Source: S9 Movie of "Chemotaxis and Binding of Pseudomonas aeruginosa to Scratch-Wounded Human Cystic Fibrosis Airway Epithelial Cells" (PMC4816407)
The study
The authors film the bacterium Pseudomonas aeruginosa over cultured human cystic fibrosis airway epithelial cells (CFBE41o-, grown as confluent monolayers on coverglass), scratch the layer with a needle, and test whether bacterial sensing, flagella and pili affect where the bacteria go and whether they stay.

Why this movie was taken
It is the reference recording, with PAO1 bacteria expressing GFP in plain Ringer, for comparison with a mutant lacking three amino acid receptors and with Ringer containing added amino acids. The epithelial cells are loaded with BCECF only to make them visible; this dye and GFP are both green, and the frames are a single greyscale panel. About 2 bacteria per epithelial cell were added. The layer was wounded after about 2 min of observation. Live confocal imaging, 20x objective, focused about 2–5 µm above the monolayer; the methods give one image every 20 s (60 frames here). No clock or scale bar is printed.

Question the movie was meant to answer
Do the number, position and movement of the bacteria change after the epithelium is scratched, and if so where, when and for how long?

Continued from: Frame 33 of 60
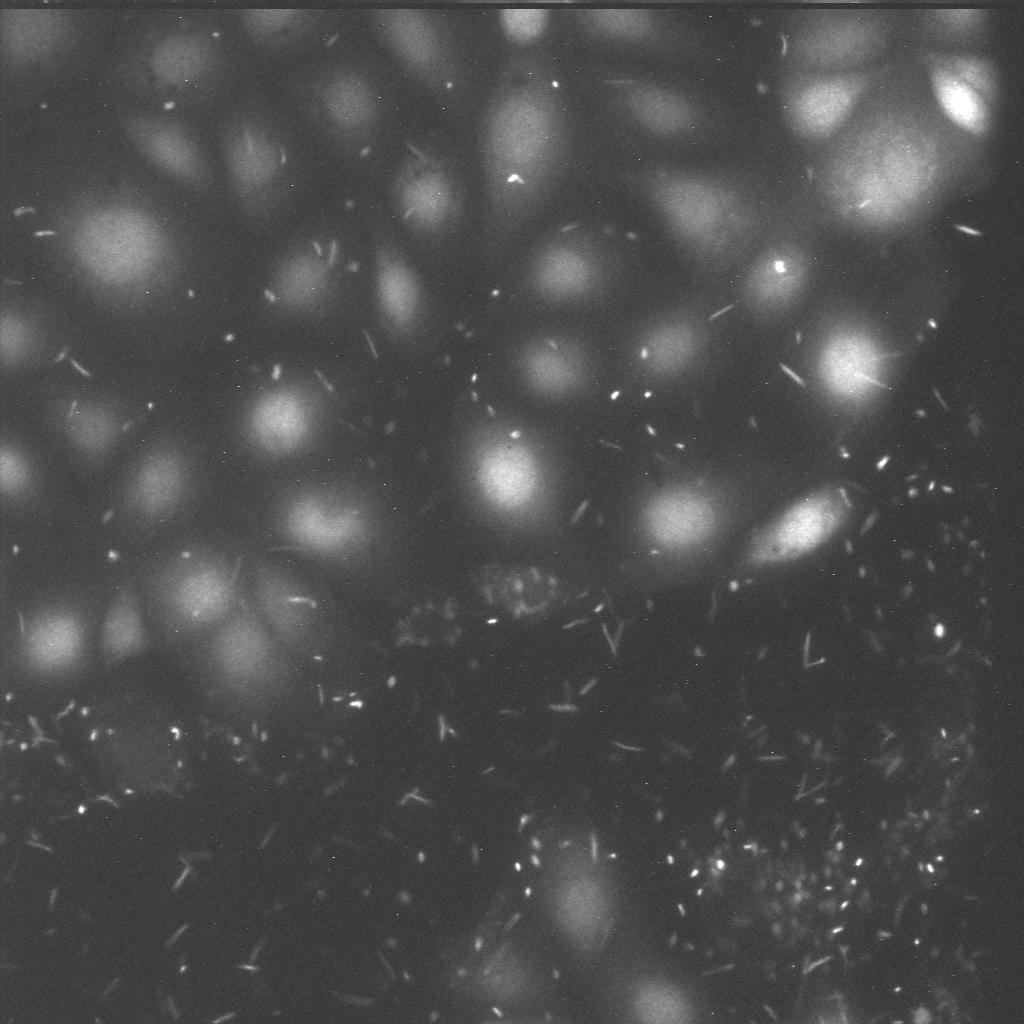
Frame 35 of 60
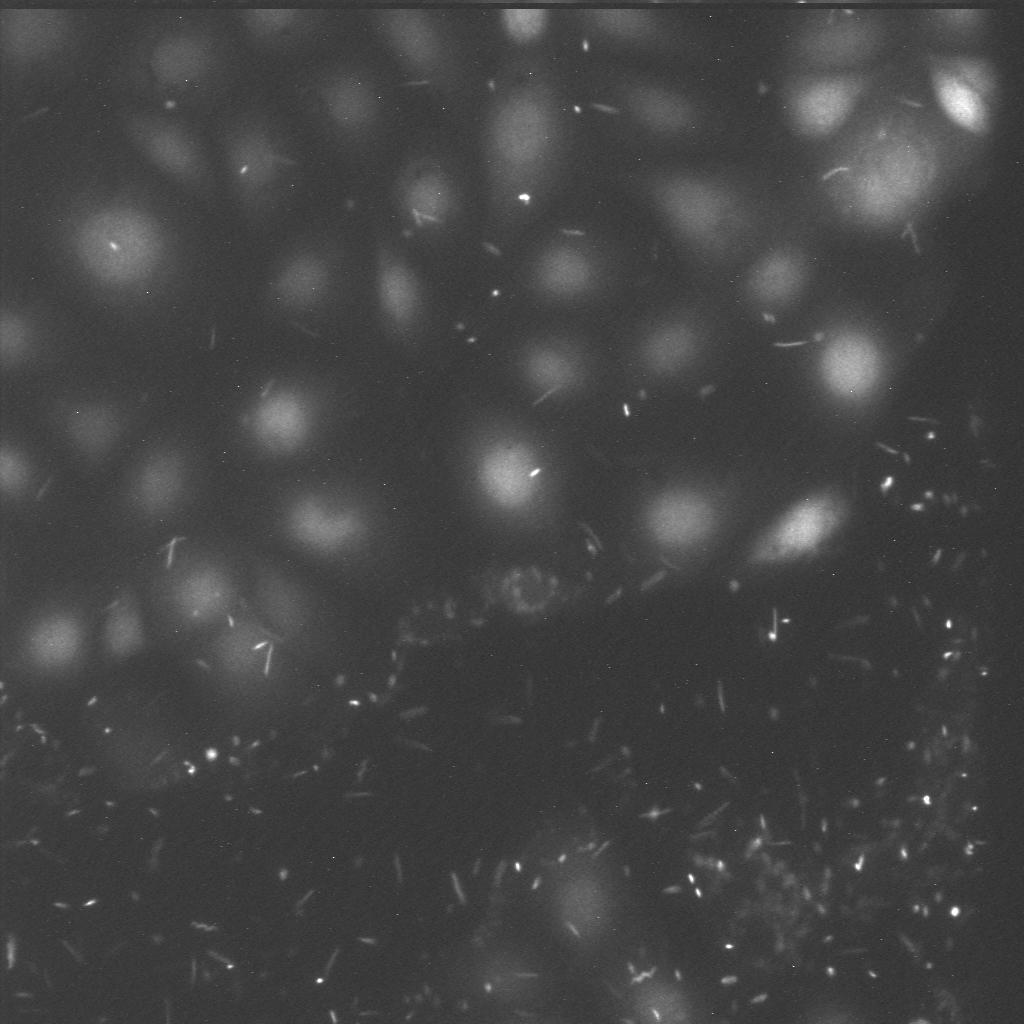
PAO1 is starting to thin over the intact epithelium, while swimmers still explore the wound and a slower group stays on the cell remnants. Over 40 s the swimmers above intact cells drop by about half. In the bare wound nearly all the streaks are replaced, yet their number falls by only about a fifth, so arrival and departure there still roughly balance. Attractant has probably begun to fade first away from the damage, leaving a gradient that holds bacteria closer to it. Some traces are again V-shaped, consistent with ongoing reversals.

Bacteria remain clustered over the large lower ghost and along the torn right margin. At least one bright speck on the ghost keeps its place through the interval, as does the bacterium beside the spindle-shaped margin cell, supporting attachment for a minority. Many specks on the ghost look fainter, but intact epithelial cells dim too, so a small focus change is more likely than detachment or new BCECF leakage; it could exaggerate the loss over intact cells but would not spare the wound.

Over intact cells, one bright body creeps only slightly above an upper cell, and a bacterium between cells stays fixed, so damage is not required for every attachment.

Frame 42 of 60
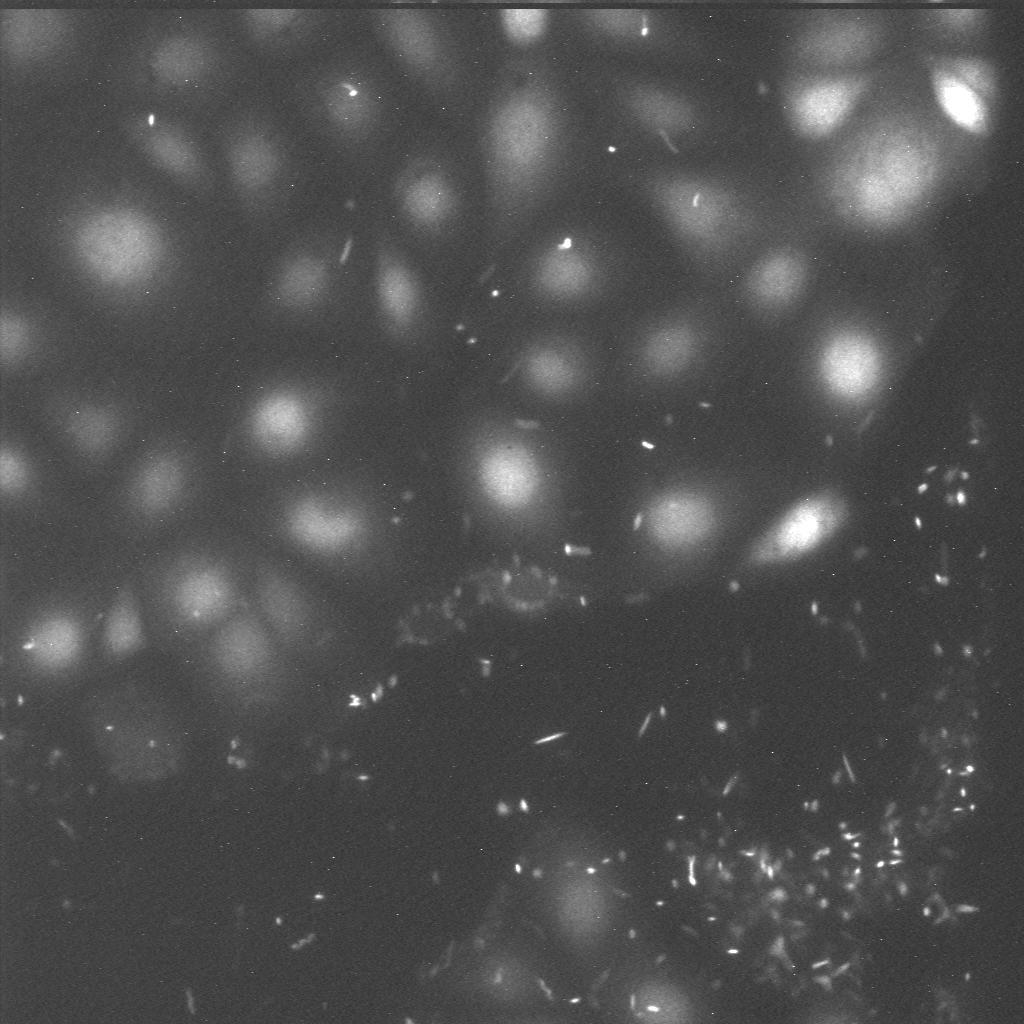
PAO1 is withdrawing from the open wound but staying on the largest cell remnant, about eleven minutes after the scratch. Swimmers were still plentiful in the wound two minutes ago, then thinned over the last minute or so. Its lower-left half now holds only a scattering of specks, and few streaks cross the intact cells. Intact cells look brighter now, so general dimming cannot explain the loss, although a focus shift could contribute. The broad attractant cloud has probably been diluted by diffusion, and perhaps partly consumed, so swimmers disperse.

Dozens of mostly compact bacteria still crowd the large lower ghost, with others along the right margin, consistent with lingering local leakage, adhesion or both. The bacterium beside the spindle-shaped cell remains attached.

The build-up around the lower-left ghost has thinned, so it was mostly transient, apart from a small cluster on the nearby wound edge. The two central ghosts still attract few.

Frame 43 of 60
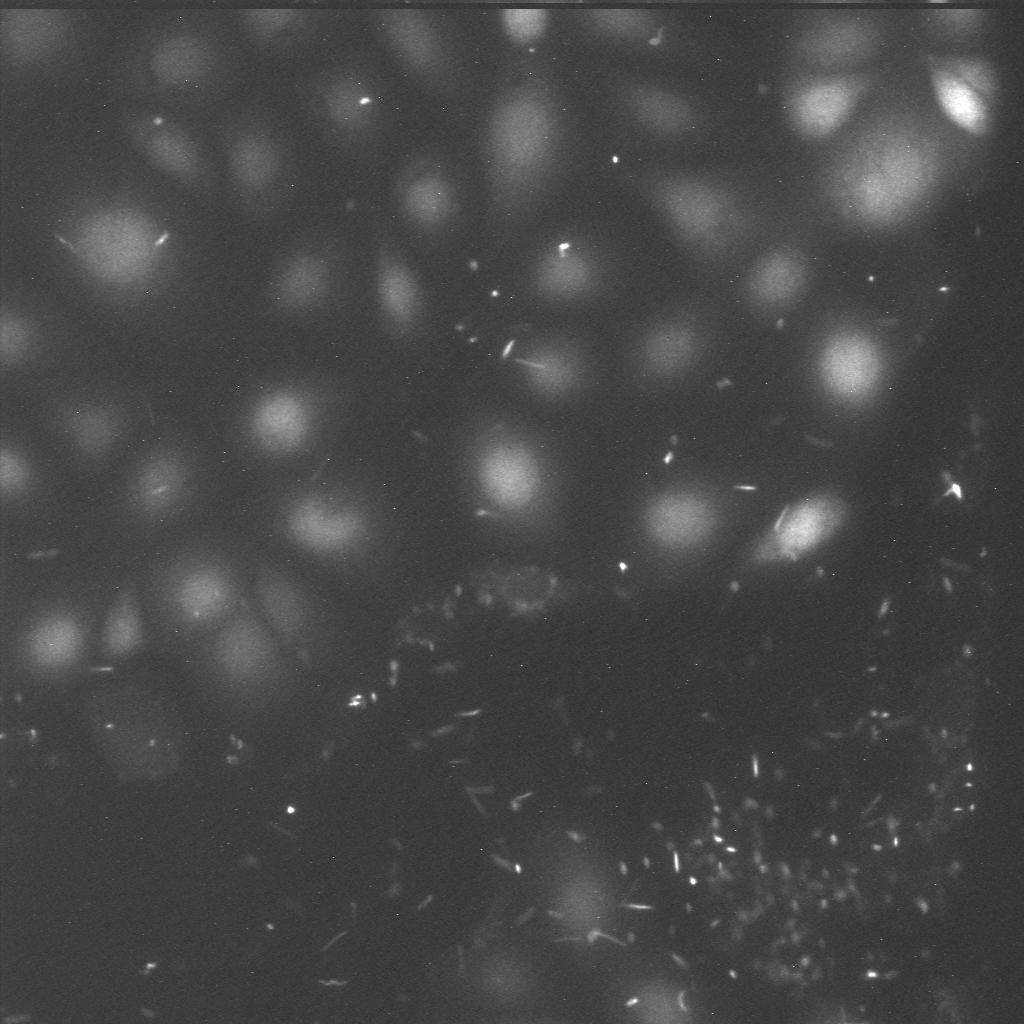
PAO1 is still visiting the wound, so its withdrawal is less complete than the last note implied. Within 20 s, a new set of swimmers has appeared over the middle of the bare area and around the surviving cells at its lower edge, leaving short streaks and bent traces in many directions. This rebound is local, because the wound as a whole holds no more bacteria than before, and it is probably ordinary turnover through the thin focal slice. The far lower-left wound remains sparse.

Dozens of bacteria remain over the large lower ghost, mostly as compact spots. They look fainter, but intact cells dim slightly too, so a small focus shift is more likely than detachment. Along the upper right margin, a group of about seven has shrunk to one or two, suggesting that many there were only lingering.

A firmly held minority persists: the bacterium beside the spindle-shaped cell, the small cluster on the left wound edge, and a fixed speck between intact cells that has kept its place since before the wound. A bright body over an upper cell changed outline but hardly advanced this time. It has travelled slowly across that cell over the past two minutes, so it is probably a drifting clump or close pair, not a tethered bacterium.

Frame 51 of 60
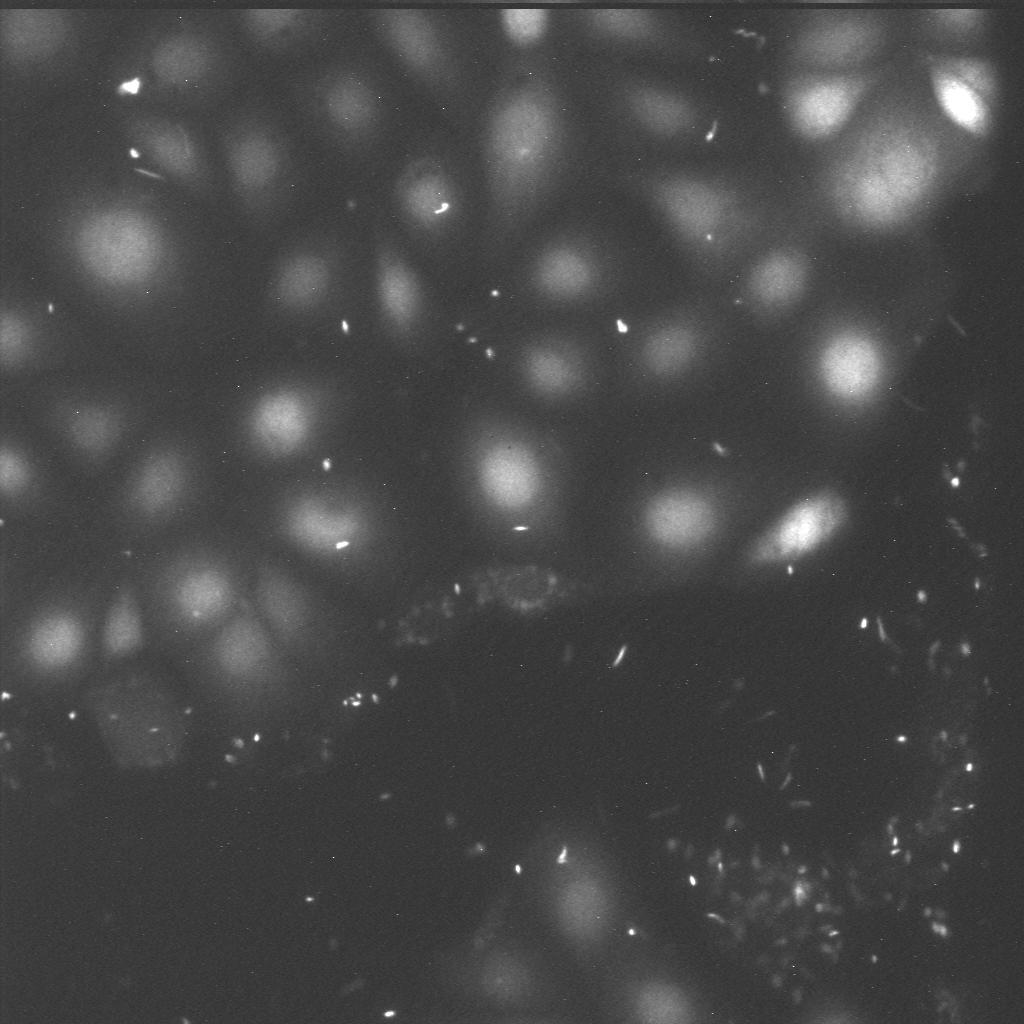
PAO1 is now leaving both the open wound and the largest cell remnant, about fourteen minutes after the scratch. The swimmers over the bare area have dwindled to a few short traces, so the last note's rebound was indeed brief turnover. The large lower ghost still carries the densest group, but about a third fewer bacteria than before. Intact cells look about as bright as before, so dimming cannot explain the loss; the earlier fading may have included real departure. Depletion or dilution of attractant from emptied cells probably lets loosely held bacteria swim off, though swimmers may also have moved out of the focal slice.

Even long attachment can end: the bacterium beside the spindle-shaped cell left 20–40 s ago after nearly 13 minutes in place. What remains is increasingly an attached fraction. The left wound-edge cluster has gained a few members, and several specks around the ghost and right margin keep their places, as do three between intact cells. The bright body over the upper cell has moved on by about one cell spacing in 160 s while changing outline, far too slowly for ordinary swimming. Its heading resembles that of the slow drifters seen before the wound, so weak flow probably carries it. The epithelial margin has not advanced, so there is no visible repair.

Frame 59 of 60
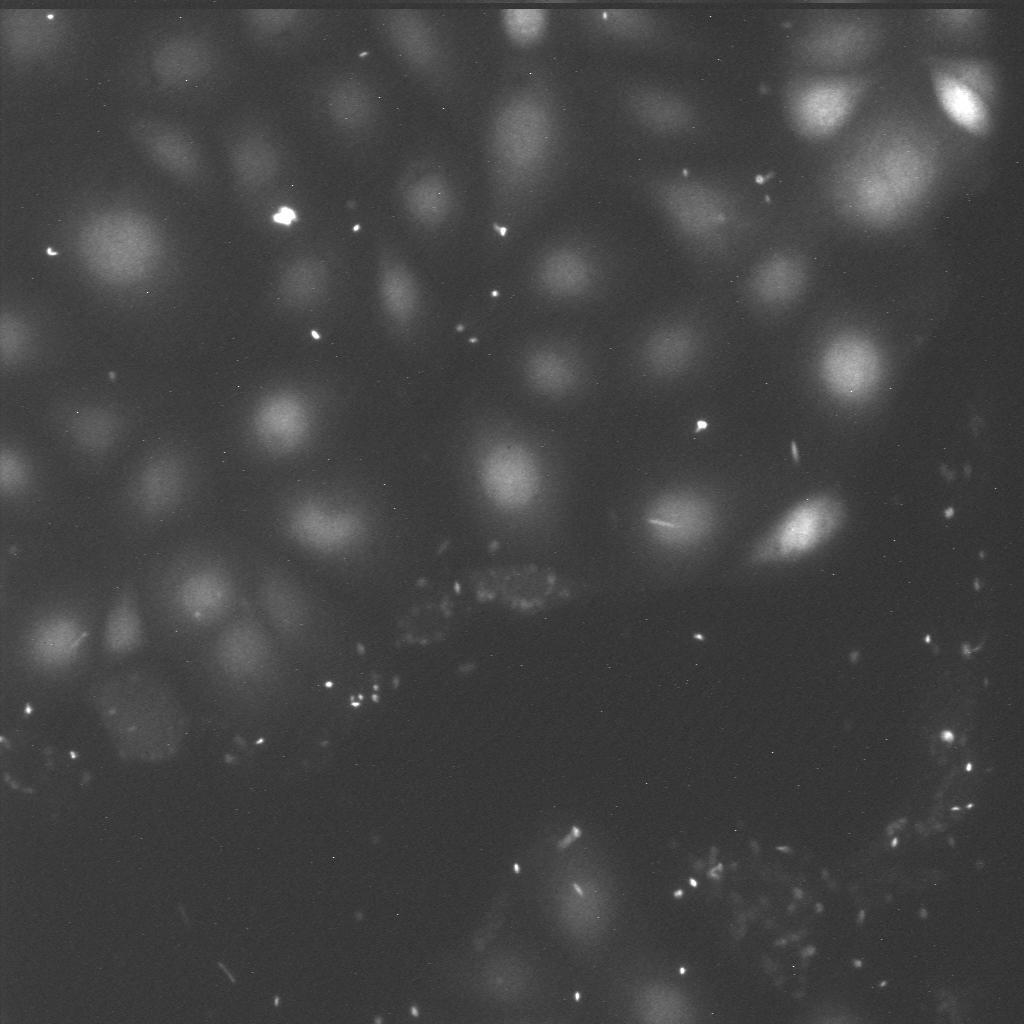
PAO1's swimming population is nearing its sparse pre-wound level, about 17 minutes after the scratch. Swimmers occasionally reappeared near the right margin, but the open wound is now nearly empty. The large lower ghost has kept losing bacteria, leaving a loose, mostly faint group. Intact cells are slightly dimmer, so a focus change or bleaching may exaggerate this, but not the loss of so many bright compact spots. Attractant from emptied cells has probably run down, while fresh streaks over intact cells show that remaining bacteria can still swim.

The attached minority persists: the left wound-edge cluster holds about half a dozen bacteria, and several specks on the right margin and three between central cells keep their places. Over the intact layer, at least three bright bodies instead travel slowly along similar headings while changing outline, the largest probably a clump. They move toward the wound, but the slow drifters before the scratch kept nearly the same heading, so weak flow explains this better than attraction to the damage. Survivors retain BCECF, and the margin still has not advanced.

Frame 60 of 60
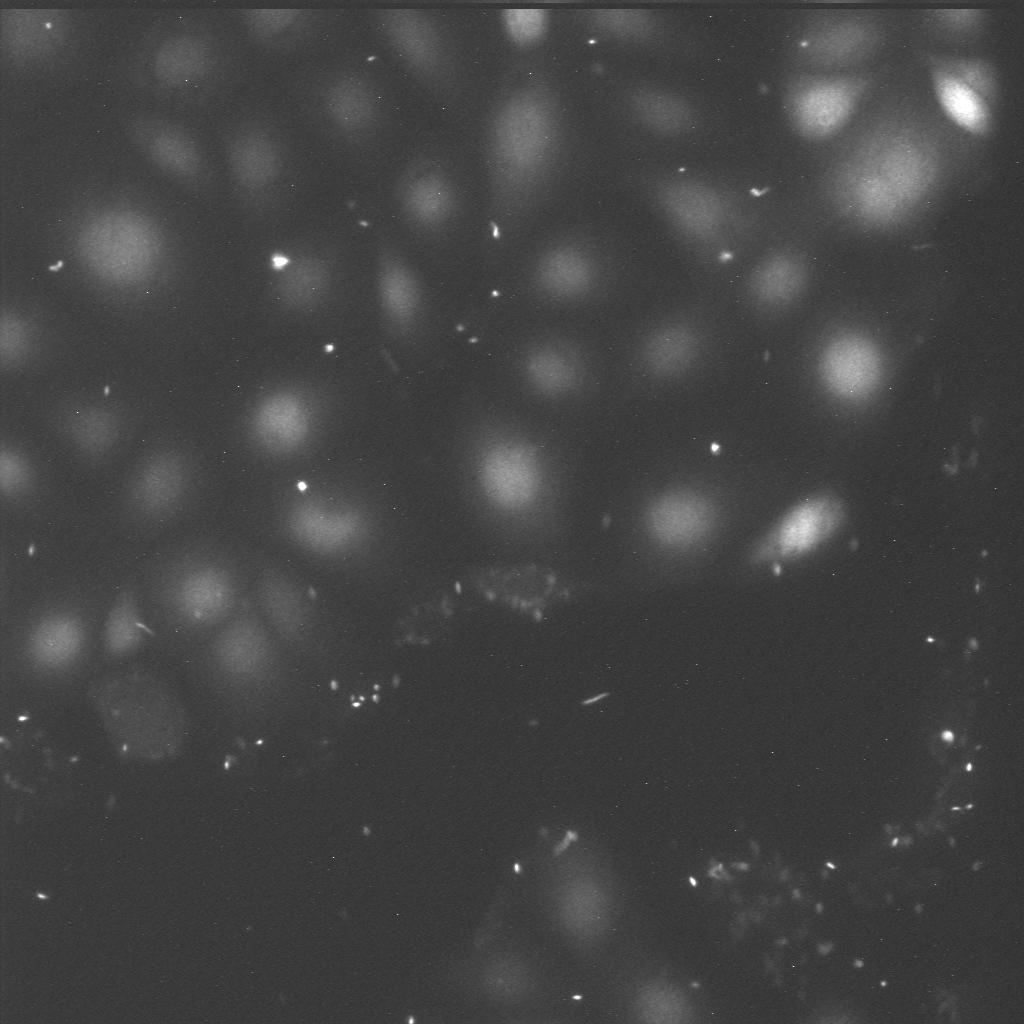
PAO1 ends the recording with its transient recruitment largely over, leaving a small residue on the damage about 17 minutes after the scratch. In these last 20 s only isolated swimmers appear: the trace over a margin-side cell has gone, and one new streak crosses the bare wound, so motility persists without renewed gathering. Although the swimmers are back near their starting number, the total is not, because bacteria kept on remnants and margins still outnumber the baseline.

The left wound-edge cluster, several right-margin bacteria and three between central cells stay put, one of those three since before the wound. The large lower ghost keeps its loose, faint group, part of which may be debris. Over the intact layer, the bright clump and several neighbours shift again along the same heading as the pre-wound drifters, at unequal speeds, which suits weak flow acting at different heights, though slow swimming could add.

Overall, recruitment was rapid and broad, then densest on dead cells, and mostly reversible. A fading chemoattractant plus limited adhesion probably explains this, but only the mutant and amino-acid comparisons can identify the cue.

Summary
The system pairs a cystic fibrosis airway epithelium with motile *P. aeruginosa* in the fluid above it. For the first 2 min 20 s, ten to twenty-five PAO1 were visible over the intact layer, mostly swimming through the focal slice, with a few tethered or drifting. By 2 min 40 s the needle had torn away a broad strip of cells, and several margin cells then lost their BCECF, so their membranes leaked. Bacteria increased within 20–60 s, reaching around a hundred by 5 min 20 s, 150 by 8 min and a peak near 300 at about 10 min 40 s, too fast for division. They were widespread at first; by the peak they were densest on dead cells, especially the large lower ghost. Swimmers thinned first over intact cells, halving between 10 min 40 s and 11 min 20 s, then in the wound from about 12 min 40 s. The ghost's population had fallen by 16 min 40 s. At 19 min 40 s isolated swimmers and an attached residue remained. Surviving cells kept BCECF and the margin did not advance. Chemotaxis toward leaked solutes plus limited adhesion probably explains this.

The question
Yes, all three changed. Compare frames 1–8 with 17–33: numbers rose more than tenfold, beginning 20–60 s after the scratch and peaking about 8 min after it. Bacteria gathered broadly over wound and intact cells (frames 17–33), and from about frame 28 most densely on the large ghost, with a smaller build-up on the right margin. Most dispersed between about 9 and 17 min after wounding (frames 34–60), leaving attached bacteria above baseline. The movie answers number, place and duration clearly for this one field. It answers movement only partly: streaks show swimming and compact spots suggest slowing, but 20 s intervals prevent tracking swimmers. Alone it cannot identify the attractant or receptor. In the companion movie of the mutant lacking three amino acid receptors, a larger wound held only a few bacteria at any time, with no build-up, which argues against needle stirring alone and for amino-acid sensing, although that strain was stained differently.

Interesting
1. Dead cells differed: the large lower ghost held dozens of bacteria, the two central ghosts few. Its larger contents or slower leakage may matter, or its exposed surface may be stickier. The difference is clear, the cause uncertain. Single-cell laser lysis, with pilus and chemotaxis mutants, would separate attraction from adhesion.

2. Attachment had different lifetimes. The bacterium beside the spindle-shaped cell settled within a minute of the scratch, held nearly 13 min (frames 11–49) and was gone by frame 50. One between intact cells kept its place in every frame from before wounding to the end. The left wound-edge cluster gained members from about frame 33 to the end, even as swimmers left. Some bonds may be reversible, others lasting. I am fairly sure of the durations, less of the cause; faster imaging with pilus and flagellum mutants and gentle washing would test it.

3. V-shaped swimming traces were frequent in the wound (frames 31–35). They fit flagellar reversal, which in tracked *P. aeruginosa* turns the path by about 166°; serine gradients lengthen up-gradient runs without changing that angle (PMC4817248). Reversal is likely; modulation here is a guess. High-speed tracking before and after wounding, compared with the receptor mutant, would measure reversal rates.

